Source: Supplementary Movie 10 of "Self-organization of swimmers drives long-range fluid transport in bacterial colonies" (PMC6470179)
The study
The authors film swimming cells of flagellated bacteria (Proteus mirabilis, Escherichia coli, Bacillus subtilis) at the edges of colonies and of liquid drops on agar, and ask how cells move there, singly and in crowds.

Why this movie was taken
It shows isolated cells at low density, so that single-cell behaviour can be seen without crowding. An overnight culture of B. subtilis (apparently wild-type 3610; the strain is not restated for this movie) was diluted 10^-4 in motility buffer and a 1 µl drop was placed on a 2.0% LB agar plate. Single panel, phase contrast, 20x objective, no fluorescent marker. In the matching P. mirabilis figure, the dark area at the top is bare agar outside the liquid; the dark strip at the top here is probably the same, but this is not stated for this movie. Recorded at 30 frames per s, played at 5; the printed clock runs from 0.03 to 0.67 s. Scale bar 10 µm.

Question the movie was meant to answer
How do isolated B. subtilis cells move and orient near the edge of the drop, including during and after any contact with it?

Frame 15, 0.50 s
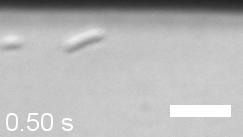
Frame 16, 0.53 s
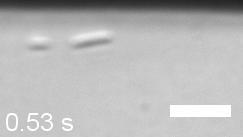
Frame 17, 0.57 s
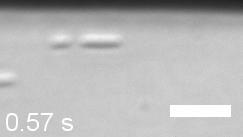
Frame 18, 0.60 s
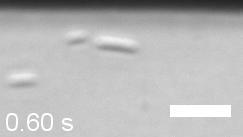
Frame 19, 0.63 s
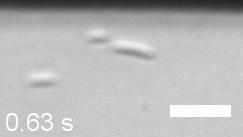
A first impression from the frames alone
Leader speeds up while its follower slows, then the two paths diverge sideways. Seen: the second cell's steps fall from about 135 to 105 to 75-80 µm/s and then stay near 90-100, while the first cell rises from about 33 to 45 to 80-85 µm/s. The gap shrinks to about 1.5 µm or less without visible body contact. From about 0.57 s the first cell's centre drifts roughly 2 µm inward and the second's roughly 1 µm rimward, so they go from in line to side by side. Known: B. subtilis flagella extend several µm beyond the body, so the follower must enter the space where the leader's trailing bundle would be. Inference: the follower may push, or be held back by, the leader's bundle, and a deflected bundle could yaw the leader inward. This would make the departure from the rim a pair event. The leader had already begun to turn and translate by 0.50 s, so the follower is not needed for the start.

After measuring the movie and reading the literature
Trailing bacterium slows behind one leaving the edge
In one filmed encounter, a swimming bacterium slowed as it came up close behind another that was still turning at the rim of a liquid drop, and the two drifted sideways apart; the front cell was only regaining its own normal speed, and whether the rear cell slowed because of the front one is not settled, since a cell alone at a rim also varied in speed.

What could not be tested comes first. Movie 10 holds one pair, no flagella are visible in it, and no movie shows lone B. subtilis leaving a rim. The cause of what follows is therefore inference.

A B. subtilis cell swims to the rim of a drop, stops with its front pole there, turns clockwise and leaves. As it starts along the rim a second cell comes up behind. The first reader saw the rear cell slow, the front cell speed up, and the two part sideways.

That is in the pixels, once. The follower's steps are 134, 108, 83, 100 and 88 µm/s, while the leader's rise 31, 38, 42, 83, 86, 82 µm/s. Outlines come within about 1 µm. The leader then moves 2.0 µm inward and the follower 1.0 µm rimward. Stage and rim are still.

That the follower drives the departure is not shown. Before the rim the leader swam at roughly 84-95 µm/s, so it only recovers its own speed. It turns smoothly through parallel, ever more slowly as the follower closes. Two lone cells, one per movie, also accelerate: an E. coli in Movie 9 and a P. mirabilis in Movie 8, which reaches 82 µm/s with nothing nearby. Against this, neither lone cell left the rim, while both accompanied cells did, and the Movie 10 speed jump coincides with the smallest gap. Two against two, across three species, decides nothing.

The follower's slowing recurs once. In Movie 8 a cell holding 98-99 µm/s falls to 55-60 as its front reaches a turning cell's rear, then returns to 99. I first took this as good support and now rate it even. The lone rim cell in the same movie also varies, from 58 to 41 in one step and from 82 to 63 over four; a cell away from the rim dips to 67 among 82-94; the Movie 8 dip falls partly under masked trace dots; and the Movie 10 follower slows only to the third cell's 95-103 µm/s or a little below. This goes some way towards the first reader's own refutation test.

The source paper describes the clockwise turn and edge run and plots 31 P. mirabilis paths; I found no pair analysis in the parts read. Rafts and intercellular bundles are discussed in PMC8112864. Likely pair-scattering precedents could not be opened.

Verdict: real observation; ordinary rim release for the leader; a possible, uncounted brief braking of the follower.

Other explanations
RIVAL A: follower pushes or deflects the leader's bundle and yaws it inward (first reader). About 15%. For: timing of the speed jump; gap about 1 µm; accompanied cells left the rim in 2 of 2 cases, lone cells in 0 of 2; in Movie 8 the inward drift of the traced cell begins at about frames 30-31, while its companion is alongside. Against: no added yaw at closest approach; normal final speed; the Movie 8 companion is on the INBOARD side, so a push should be rimward. Needed test, not possible here: lone against followed B. subtilis, with labelled flagella. 
RIVAL B: follower slows by rim drag or ordinary speed variation, with no interaction. About 45%. For: it drifts rimward and yaws as it slows; the lone Movie 8 rim cell runs at 41-82 µm/s and varies as it goes. Against: the Movie 8 follower stayed inboard, slowed by about 45% at the meeting and recovered. 
RIVAL C: clockwise curved swimming near the agar floor contributes to the inward path (overlaps with 1). About 50%. For: known effect, restated in PMC8112864. Against: angle stops increasing in frames 19-20. 
RIVAL D: tracking or frame-timing artefact in Movie 10. Under 5%: thresholds agree, and the two cells change in opposite senses in the same intervals.

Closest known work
Nearest for the rim behaviour: PMC6470179 (source, opened): same clockwise turn and rim run; no pair analysis found. Nearest for cell-cell effects: PMC8112864 (opened): diluted swarming Enterobacter SM3 move as cohesive rafts at one speed while planktonic cells do not; it cites intercellular flagellar bundles and clockwise near-surface turning; no rim collisions or follower speeds in the passages read. PMC11623706 (opened): mean speed of swarming cells rises with neighbour number and depends on bundle state and liquid; not single tail approaches. PMC7326100 (abstract only): jammed swarm cells stop and back up; here the follower slows without reversing. Left as new: only a step-by-step record of a follower slowing near a turning rim cell, 2 events. PMC3131322 and PMC2872219, the pair-scattering and swarm-tracking papers I recalled, were not in the open collection, so close precedents there are unchecked.

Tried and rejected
A check's background was contaminated by the leader, so its numbers near the rim were discarded and the background rebuilt from leader-free frames; only its leader centres in frames 1-3, away from the rim, are kept. Automatic tracks in Movie 8 near the drawn dots show jumps (for example 84-164 and 79-151 µm/s) that may be overlay or merging errors; they are not used either way, though real lone-cell variation there cannot be excluded. The key Movie 8 pair and the lone rim cell were re-measured with dots masked. Movie 9's scale bar gives implausibly high speeds, so only relative speeds are used. Movies 4 and 5 are too dense. That the follower starts the leader's turn was rejected. Most paper searches returned unrelated work.

